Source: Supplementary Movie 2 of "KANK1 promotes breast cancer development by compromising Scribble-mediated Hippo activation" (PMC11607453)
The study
The authors ask what KANK1, a protein of epithelial cells that links focal adhesions to nearby cortical microtubule complexes, does in breast tumours. They use mice carrying the PyMT oncogene, which transforms the luminal epithelial cells of the mammary gland, with or without the Kank1 gene, as well as tumoroids and a human breast cancer cell line.

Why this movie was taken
Small clusters of tumour cells were isolated from mammary carcinomas, depleted of adherent stromal fibroblasts, embedded in basement membrane matrix and filmed for about 5 days. This movie shows the knockout genotype (label: PyMT-KANK1-KO); a companion movie shows the KANK1 wild-type. Single panel, greyscale images that appear to be transmitted light, no fluorescent marker, inverted microscope. One image per hour; the printed clock runs from 0 to 112 hr. No scale bar is shown.

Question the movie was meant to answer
How do the size and shape of a tumoroid made from tumour cells lacking KANK1 change over about 5 days in culture?

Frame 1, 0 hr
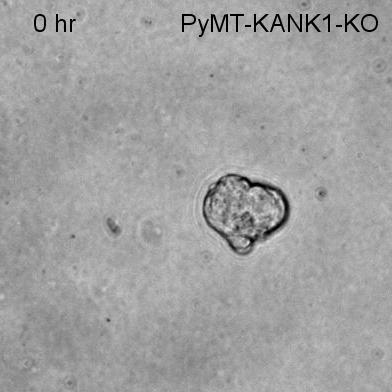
A small cluster of PyMT-transformed mammary luminal cells, lacking KANK1, sits in basement membrane matrix, the laminin- and collagen IV-rich layer that mammary epithelium normally rests on. The cells hold one another through cadherin junctions and grip the matrix through integrins. In other cells, KANK proteins bind talin at the rim of focal adhesions and recruit cortical complexes that capture microtubule ends, which restrains RhoA-driven contractility and promotes adhesion turnover. PyMT supplies the growth drive by engaging Src, PI3K and Ras-MAPK signalling. With most fibroblasts removed, the movie asks what the tumour cells themselves do without that link: how fast they multiply, and whether they stay compact, round up, bud or invade.

At the start, the cells are already a cohesive fragment rather than loose singles. They share a sharp, continuous outer border, and individual cell boundaries inside are hard to make out. The outline is lobed, with a cleft between two broad lobes and one small, rounded cell or bulge protruding at the edge, so surface tension has probably not yet smoothed the shape left by dissociation. No strands or protrusions enter the matrix, and no clear lumen is visible. This sets the baseline for size and shape.

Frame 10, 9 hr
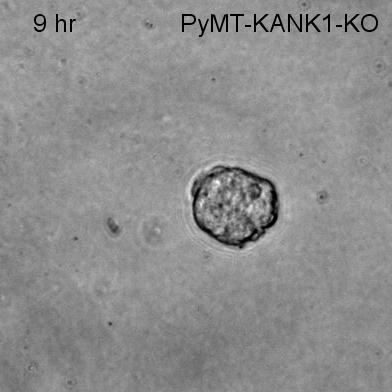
The knockout cells compact their irregular fragment into a rounder tumoroid, and they do it by rearranging rather than growing: the cluster's width hardly changes while its outline smooths. The protruding cell or bulge still stands out at 2 hr, then flattens into the border by about 4 hr. The cleft between the lobes becomes shallow and is nearly gone by 9 hr. Cadherin adhesion and cortical actomyosin tension probably drive this, since together they minimise free surface, as in other epithelial aggregates. Losing KANK1 might raise that contractility, but this movie alone cannot show it.

The surface stays active. A small bulge appears on the opposite flank at 3 to 4 hr, and a broader one is prominent at 8 hr and lies flatter at 9 hr. These could be cells shifting along the surface, blebs, or cells rotated into view. No strands invade the matrix, so compaction precedes any clear expansion.

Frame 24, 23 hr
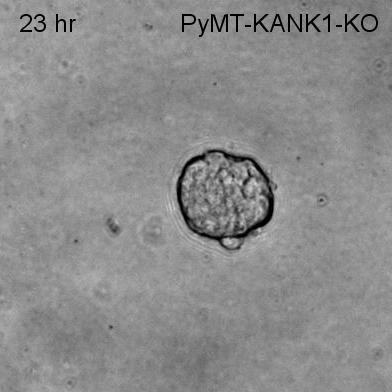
The knockout tumoroid now begins to enlarge, while its surface takes until about 19 hr to settle. Thin, layered bulges stay along one lower flank until 18 hr, and a ragged film on the opposite shoulder merges into the body by 16 hr. The border is smoothest at 19 hr, when the body is briefly oval. By 23 hr it is rounder and about a third larger in projected area than at 9 hr. PyMT-driven division probably contributes, but no mitosis can be resolved, and cell swelling or flattening could also add area.

The enlargement is lopsided: the upper pole and one flank advance while the lower pole and the other flank hold their place. Nearby matrix specks drift slightly the opposite way, so drift does not explain it. The cells may be pulling or pushing unevenly on the matrix through integrins.

A clear bulge appears at the lower pole at 16 hr, flattens by 19 hr, returns at 20 hr and stands out as a rounded body through 23 hr. Lasting for hours, it is unlikely to be a minutes-long bleb and fits a cell being extruded or loosely attached. Interior cell outlines are sharper on one side, perhaps partly from focus. No lumen or invasive strand appears.

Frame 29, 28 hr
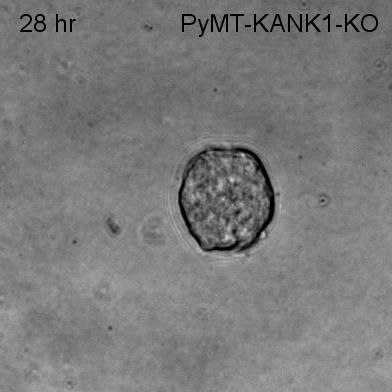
The knockout tumoroid takes its protruding cell or bulge back into the common border, which makes extrusion, my earlier reading, less likely. The bulge stands out at 23 hr and narrows at 24 hr as the adjacent border draws to a point around it. It is partly enclosed at 25 hr and only a small tip at 26 hr, and by 28 hr that pole is broad and blunt. Its tip barely retreats; the body advances to meet it. Neighbouring cells probably spread around it through cadherin contacts while cortical tension flattens the surface, although rotation out of view could look similar.

The body lengthens by roughly 15% along this axis with almost unchanged width, becoming slightly oval. Its projected area rises by about 13 to 17% in five hours, more than absorbing one small bulge can supply, so continued growth or spreading of the cells must contribute as well as rearrangement. The outline changes hourly, showing a still-mobile surface, but the tumoroid remains cohesive, with no invasive strand or visible lumen.

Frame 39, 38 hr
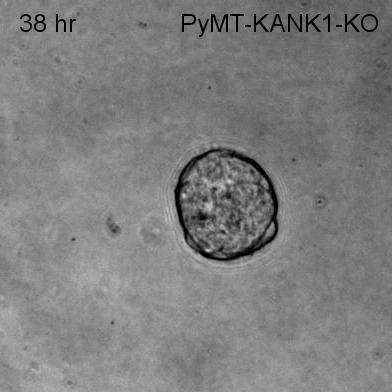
The knockout tumoroid keeps growing slowly while cells at its surface bulge out and flatten again. It rounds up at 30 hr, losing the length gained by 28 hr, so part of that elongation was a passing change of shape. It lengthens again by 33 hr, and by 38 hr it is wider and longer, with about 10 to 15% more projected area than at 28 hr. Division is the likely source, but no mitosis is resolvable.

On one flank a bulge appears by 33 hr, is small and rounded at 36 hr, and by 38 hr is a clear lens lying against the body. Another, across the lower pole, rounds out at 36 hr and lies flat at 38 hr. These are probably rim cells rounding and respreading on their neighbours, though rotation or fluid-filled blisters remain possible. A pale, round body inside the lower rim at 33 to 35 hr could be a rounded cell or a vacuole.

Cohesion holds: no strand enters the matrix, and no lumen is visible.

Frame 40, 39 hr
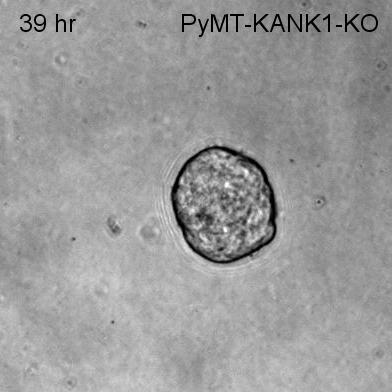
The knockout tumoroid appears to draw the lens-shaped bulge on its flank back into the cell mass. At 38 hr a sharp inner boundary separates the clear lens from the body. By 39 hr that boundary has largely faded and granular cell texture reaches toward the bulge, which remains as a blunt shoulder with a shallow notch above it. The thin layer along the opposite lower rim also becomes less distinct from the body. Rim cells are probably extending their cadherin contacts with the cells beneath. A fluid-filled blister draining, or a slight rotation or focus change, could look similar, since the interior texture also looks different throughout.

The body is about 5% longer and hardly wider, with flatter sides. One hour is too short to call this growth, given how often the shape has fluctuated, so cells shifting under cortical tension are more likely. The border stays continuous, with no invading strand.

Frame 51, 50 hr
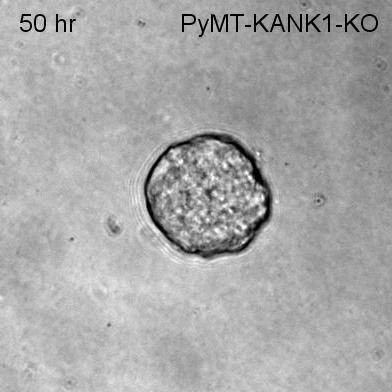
The knockout tumoroid now grows faster and rounds up again. Its projected area rises fairly steadily by about a quarter in 11 hours, roughly twice the gain of the previous ten. It lengthens first, by about 43 hr, then mainly widens after 46 hr, ending nearly circular. PyMT-driven division is the likely source, with cortical tension spreading the added cells evenly, but no mitosis is resolved and flattening could contribute.

Rim cells keep remodelling the surface: a clear lens at one shoulder at 41 hr is gone by 43 hr, and a thin clear crescent lines the neighbouring flank at 44 hr. The older blunt shoulder has smoothed by 43 hr. From 45 hr a tiny granular fragment lies outside that flank, perhaps shed cell material.

Growth is lopsided. The opposite flank advances far while this one hardly moves, and matrix specks near and far shift little, so drift does not explain it; uneven expansion and collective displacement probably combine. The 50 hr border is gently scalloped in places, but no strand invades the matrix.

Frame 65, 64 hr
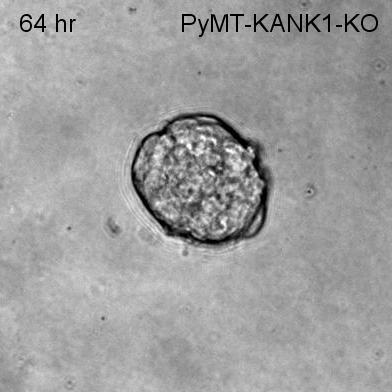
The knockout tumoroid keeps enlarging, but more slowly, while its surface breaks into temporary bulges. Its projected area rises by about 16% in 14 hours, most of it before 58 hr. A notch beside a small bulge appears on the flank next to the shed fragment at 55 hr, and by 57 hr that flank is scalloped by several rounded cells or blebs. By 59 hr most have flattened as the body lengthens obliquely, and by 62 hr it is smoother and rounder. Curved streaks beneath the rim then suggest flattened outer cells wrapping the core.

At 64 hr a clear lens stands off the lower flank and a notch sets off a shallow lobe on the opposite shoulder, so smoothing is again incomplete. Rim cells are probably rounding, perhaps some in mitosis, and respreading under cortical tension; neither buds nor invasive strands form.

From about 56 hr matrix specks, near and far, shift in the same direction as the tumoroid and roughly two-thirds as far, so matrix or stage drift explains much of its displacement in these hours.

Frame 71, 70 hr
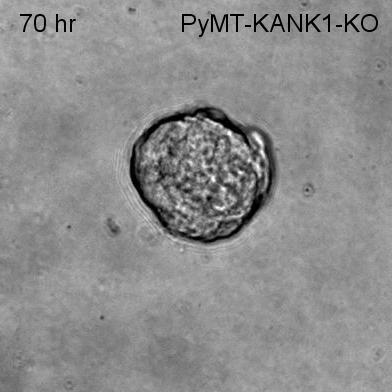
The knockout tumoroid resolves one set of surface irregularities and then forms another, so its outer layer is still being remodelled with little net growth. The notch and shallow lobe on one shoulder merge into the border by 65 hr, and the clear lens on the lower flank thins then and is gone by 66 hr. As it disappears, a crescent forms higher on the same side. This is distinct by 67 hr and by 70 hr has become a raised cap with a sharp inner boundary and a notch above it. A smaller clear bulge persists at the upper pole from 68 hr.

Outer cells are probably rounding or sliding over the core while neighbours respread. Collective rotation, known in other mammary acini, could also carry a cell around the rim. However, the coarse interior texture usually matches from one hour to the next with almost no turn, which argues against the whole body spinning in the image plane; rolling out of plane, or sliding of the outer layer alone, remains possible.

The opposite flank draws to a blunt point at 67 to 68 hr, then rounds off, consistent with shifting cortical tension. Projected area gains perhaps 5%, partly from the cap. No strand invades the matrix.

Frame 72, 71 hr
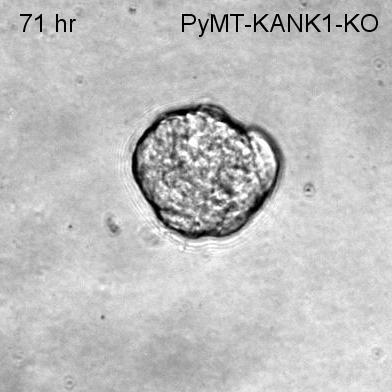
The knockout tumoroid pushes its flank cap further outward within an hour, so the raised crescent becomes a thick, clear lens. The cap's outer rim advances while nearby matrix specks barely move, so drift does not explain the change. The sharp boundary against the granular core persists and the notch above it deepens.

The cap thickens without lengthening along the rim, which fits one or more outer cells rounding up, perhaps for division, though no chromosomes or cleavage furrow can be seen. It also seems to gain area, however, and lacks the core's granularity, so a blister filling with fluid, or cells rotating into view, remains plausible. The overall brightening probably exaggerates how clear it looks.

Elsewhere, the small bulge at the upper pole persists and the lower pole flattens into a shallow dent, probably as cortical tension shifts. The core hardly changes in size, so this is local remodelling rather than measurable growth. The border remains continuous, without invasive strands.

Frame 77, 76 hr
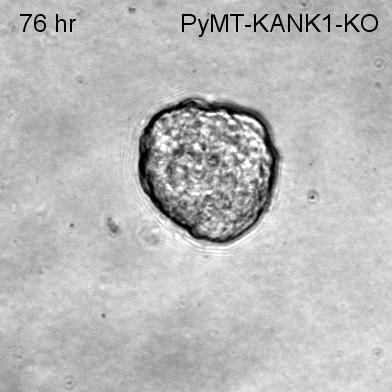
The knockout tumoroid absorbs its flank cap and then rearranges the rest of its surface, while growing only slightly. The cap thins at 72 hr. By 73 hr the notch above it is almost gone and granular texture reaches the rim, leaving the body stretched toward that side. At 74 hr a curved boundary marks a longer, thinner, granular layer along the flank. Outer cells probably rounded and then respread over the core through cadherin contacts; that texture weakens my fluid-blister reading at 71 hr, though rotation could still contribute.

The upper pole bulges next: a clear blister-like bulge appears at 74 hr, a small rounded one beside it at 75 hr, and both are nearly flat by 76 hr, while a crescent forms on the adjoining shoulder. The body shortens across and lengthens toward a tapered lower pole, as expected if cortical tension shifts among mobile cells. Projected area gains about 5%, mostly after 74 hr, so slow growth or slight spreading continues beneath the larger change of shape. No invasive strand forms.

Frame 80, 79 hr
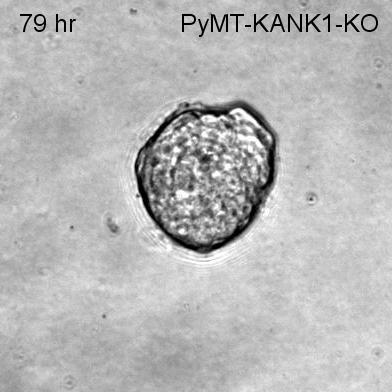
The knockout tumoroid briefly rounds up, then reshapes again as its outer layer gathers into a raised shoulder. At 77 hr the tapered lower pole becomes broader and blunter, so that taper was temporary. The shoulder crescent seen at 76 hr persists, and by 79 hr it is a clear, layered cap with a shallow dip beside it at the upper pole. Outer cells are probably rounding or sliding over the core, as they may have done in the earlier flank cap.

A small rounded profile appears on the lower flank beneath the cap at 78 hr. By 79 hr a shallow indentation marks that site and the border below it is flatter, perhaps because a cell has been drawn in. Across the upper pole, the border retreats and leaves a thin, granular film outside it, possibly shed cells or debris.

The body lengthens slightly toward the lower pole, but its area gains at most a few percent, which favours shifting cortical tension over growth. No invasive strand forms.

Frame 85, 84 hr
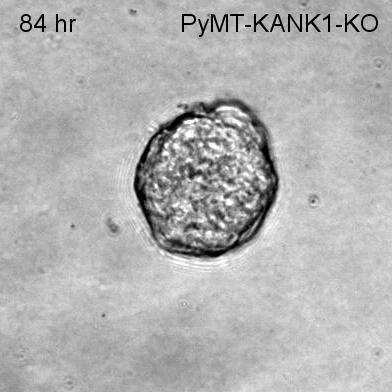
The knockout tumoroid repeatedly raises and partly reabsorbs one patch of outer cells at its upper shoulder, while its opposite end fills out. The broad cap of 79 hr sharpens into a peaked, clear bulge beside a deep notch at 80 hr, sinks into the border by 82 hr, then rises again at 83 hr. By 84 hr it is a rounded lobe with nested curved boundaries, suggesting several stacked or overlapping cells rather than one fluid blister. Cells there probably round and respread as cortical tension and cadherin contacts shift; a new bulge at the same site, or some rotation, is also possible.

The lower pole changes from tapered to broad and flat, and the indented lower flank smooths by 82 hr, leaving a thin layer along the rim that suggests flattened outer cells. Projected area gains roughly 8 to 10%, so slow growth probably continues, though the raised lobe and flattening could contribute. The granular film outside the upper pole persists, consistent with shed material. No invasive strand forms.

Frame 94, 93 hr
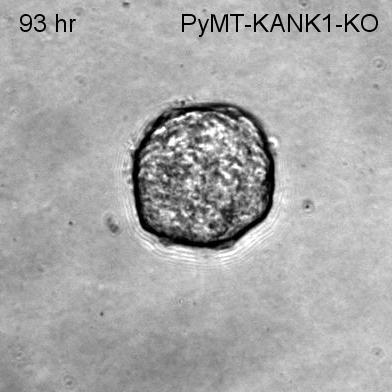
The knockout tumoroid draws its uneven outer layer into a compact, nearly circular body, and it does so by rearranging rather than growing. The shoulder lobe and its notch sink into the border by 87 hr while the body tapers toward the lower pole. A small notched tip forms there at 88 hr, shrinks to a blunt cap by 90 hr and is nearly gone by 92 hr. The clear flank lens of 87 hr flattens to a blunt corner, then smooths by 93 hr. Outer cells are probably respreading over the core under cortical tension.

The body shortens by roughly a tenth but widens a little, so projected area stays within about 3% of its 84 hr value. This is a rounding of the same outline, and the area gained before 84 hr is kept. Growth has nearly paused in projection, although cells may still be added in depth or packed more tightly. Small refractile bodies beside the flanks from 90 hr may be shed blebs or dying-cell fragments. No invasive strand forms.

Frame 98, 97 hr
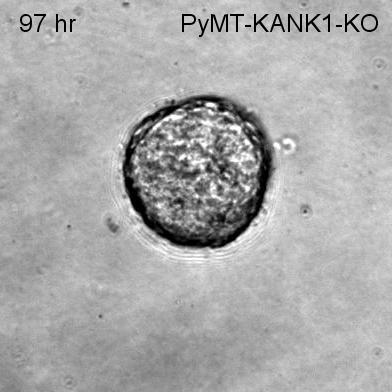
The knockout tumoroid stays round and enlarges slightly while its outer cells rearrange. Its projected area rises by only about 4% in four hours, most of it by 96 hr, which could be slow division, flattening or both.

A small pointed tip at the lower pole at 94 hr gives way by 95 hr to a streaked bulge on the lower flank, which flattens at 96 hr and joins a smooth border by 97 hr. Thin layers with inner boundaries then line both upper shoulders, suggesting flattened cells wrapping the core, probably under cortical tension.

The refractile body on one flank becomes ring-like and separates from the rim by 95 hr, with small beads beside it by 97 hr. This strengthens the reading of shed blebs or dying-cell material. No invasive strand forms.

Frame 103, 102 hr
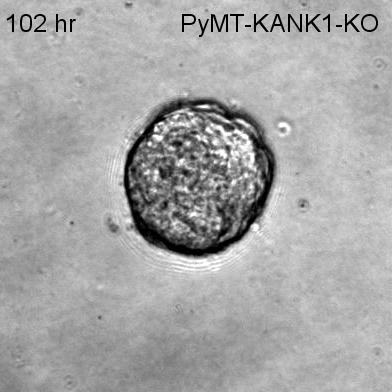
The knockout tumoroid loosens its round outline again as outer cells shift over the core, with little net growth. A clear bulge rises at the upper pole at 98 hr and flattens by 99 hr, when a lens appears on the right flank. The lens is sharper at 100 hr and by 101 hr has thinned to a corner, while layered profiles spread along the upper shoulder and lower flank. By 102 hr a notch divides that shoulder. Outer cells are probably rounding and respreading; rotation could carry a bulge around the rim, but the flank thickens before the polar bulge disappears, favouring separate events.

Projected area gains only a few percent. Specks near the tumoroid shift in different directions while distant ones barely move, so local matrix deformation, perhaps from integrin-based pulling, may accompany the drift I proposed at 64 hr. The ring-like body moves farther from the rim, as expected for shed material. No invasive strand forms.

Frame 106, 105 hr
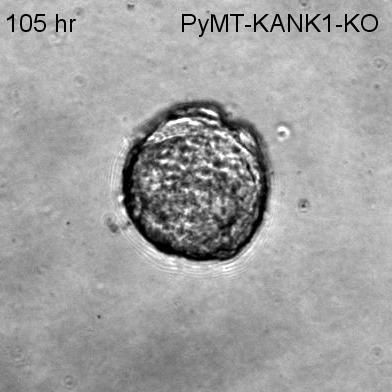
The knockout tumoroid gathers a larger cap of outer cells at its upper pole while its core stays compact, so this is surface remodelling without net growth. A clear layer with a sharp inner boundary appears there at 103 hr, becomes less distinct at 104 hr, and by 105 hr is a broad cap with a smaller lobe stacked on it. Fine granules inside the cap favour cells over a simple fluid blister. The shoulder notch softens at 104 hr, then deepens beside that lobe as a clear lens forms on the adjoining flank.

At 104 hr, narrow tapered profiles lie along the lower right flank, probably flattened cells seen edge-on; they have merged into the border by 105 hr. The lower pole extends slightly as the body narrows, leaving projected area nearly unchanged, as expected if cortical tension shifts among mobile cells. Specks near the tumoroid again move in different directions, which supports local matrix deformation. No invasive strand forms.

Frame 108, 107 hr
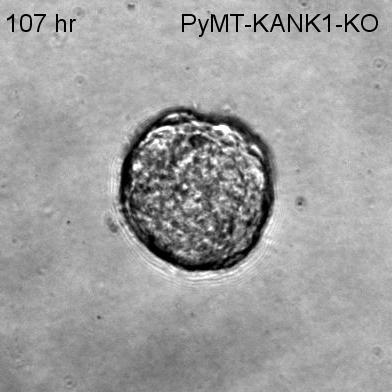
The knockout tumoroid takes most of its upper cap back into the body and expands in both length and width, ending smoother than at 105 hr. At 106 hr the cap's boundaries fold into a narrower, granular peak, while cells on the adjoining shoulder bulge into a second lobe across a wider notch. By 107 hr that lobe is nearly flat, the notch is shallow and only a thin lens remains at the upper pole. Outer cells are probably respreading over the core under cortical tension; granular texture reaching the rim again favours cells over fluid blisters.

Projected area rises by roughly 8 to 10%, spread over both hours, which is too fast for division alone, so flattening or spreading explains it better. The lower border advances while distant specks barely move, but one nearby speck shifts toward the tumoroid, consistent with local matrix pulling. The ring-like shed body is no longer at its former site, having moved or left focus. A dark patch beneath the upper rim could be a gap or overlapping cells. No invasive strand forms.

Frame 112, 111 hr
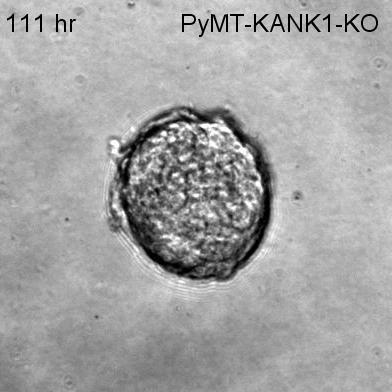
The knockout tumoroid partly separates a thin outer layer from its core along one flank while the whole body lengthens. A double boundary appears there at 108 hr, extends toward the upper pole by 110 hr, and by 111 hr the layer stands off as narrow strips with clear gaps beneath and a tapered end. This supports my reading of flattened cells wrapping the core. They are probably losing cadherin contact with the cells beneath while holding the matrix, as the core draws inward; dying cells peeling away, residual fibroblasts or a film of matrix could look similar.

A new refractile body sits at this flank from 108 hr and stays there, perhaps a bleb or shed fragment. The strips hug the surface, so they are not invasive strands.

The opposite shoulder becomes angular at 109 hr, then flattens, while the lower pole advances to a blunt corner. The core narrows as it lengthens, so projected area gains at most about 5%, favouring reshaping over growth.

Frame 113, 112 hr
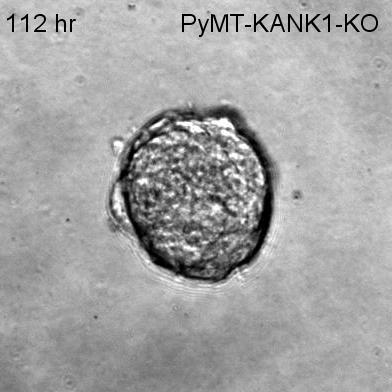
The knockout tumoroid takes the upper part of its lifted layer back into the border, while the lower part stays off the core. The free, tapered end seen at 111 hr is gone, and a continuous outer edge now encloses clear, lens-shaped spaces along the upper shoulder. Farther down the flank, a thin strip bows over a clear gap, apparently joined to the body at its upper end. Flattened outer cells are probably re-forming contacts in one place and holding by their ends in another. This partial reversal weakens my reading at 111 hr of lasting contact loss or dying cells peeling away, though a focus shift could contribute. A notch beside the lower pole deepens, and projected area barely changes.

Over 112 hr the cells stay cohesive: the tumoroid compacts, then grows slightly more than fourfold in projected area, reaching threefold by about 70 hr and adding roughly another 40% more slowly afterwards, while its surface keeps remodelling without invading. Whether KANK1 loss causes this needs comparison with the wild type.

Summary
PyMT-transformed luminal cells lacking KANK1 behave as a cohesive, remodelling aggregate. By 9 hr the lobed fragment rounds up with little expansion, probably through cadherin adhesion and cortical tension. Enlargement follows: projected area roughly doubles by 39 hr, triples by about 70 hr and is slightly more than fourfold by 112 hr. Growth is slower after 70 hr, adding roughly another 40%, and nearly level between about 84 and 105 hr. PyMT-driven division is the likely source, although no mitosis is resolved.

Outer cells repeatedly form caps and lenses, then flatten within hours, notably at 64 to 76 and 79 to 87 hr. The body rounds to a near circle by 93 hr with almost no change in area, and grows only a few percent by 97 hr. Thin layers along the rim suggest flattened cells wrapping the core. At 111 to 112 hr one such layer stands partly off the flank. No lumen or invasive strand becomes visible.

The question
The knockout tumoroid roughly doubles in diameter and quadruples in projected area over 112 hr, changing from a lobed fragment to a compact, rounded, slightly elongated body with a restless surface. The frames at 0, 39, 70 and 112 hr show the growth; 0 to 9 hr shows the rounding. It neither branches nor sends strands into the matrix.

The movie answers clearly for this one tumoroid's outline, but only partly for size: there is no scale bar, thickness is unseen, and flattening or swelling could add area. In the companion movie a wild-type tumoroid, starting slightly smaller, grows at least eightfold in outline area and carries several rounded lobes on its rim by about 100 hr. The pair fits slower growth and a smoother outline without KANK1, but one tumoroid of each genotype cannot establish it; many are needed.

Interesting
1. Surface caps rise and sink within hours, often showing granular texture. Outer cells may be rounding, dividing or sliding over the core. The coarse interior texture usually shows almost no turn between hours, so spinning of the whole body in the image plane is an unlikely cause; rolling out of plane is not excluded. Confidence in the remodelling is high, in the mechanism low. Sparse membrane and histone labels, imaged in 3D every few minutes, would separate division, migration, rotation and blisters.

2. A thin outer layer lines the rim by 97 hr and partly lifts at 111 to 112 hr. It could be a distinct flattened population, possibly keratin-14-positive, residual fibroblasts or a matrix film. Confidence is moderate for a layer, low for its identity. Staining for keratins 8 and 14, vimentin and laminin would test this.

3. The tumoroid travels nearly twice as far as the nearest matrix specks, and these move up to twice as far as distant ones; a few specks never move and are probably dust on the optics. From 56 to 64 hr most specks move together, which looks like drift, but at 39 to 50 hr one flank advances while most specks hardly shift. Lopsided growth and integrin-based pulling may therefore add to gel drift; confidence is low. Traction microscopy with embedded beads, with and without integrin or myosin inhibition, would test it.

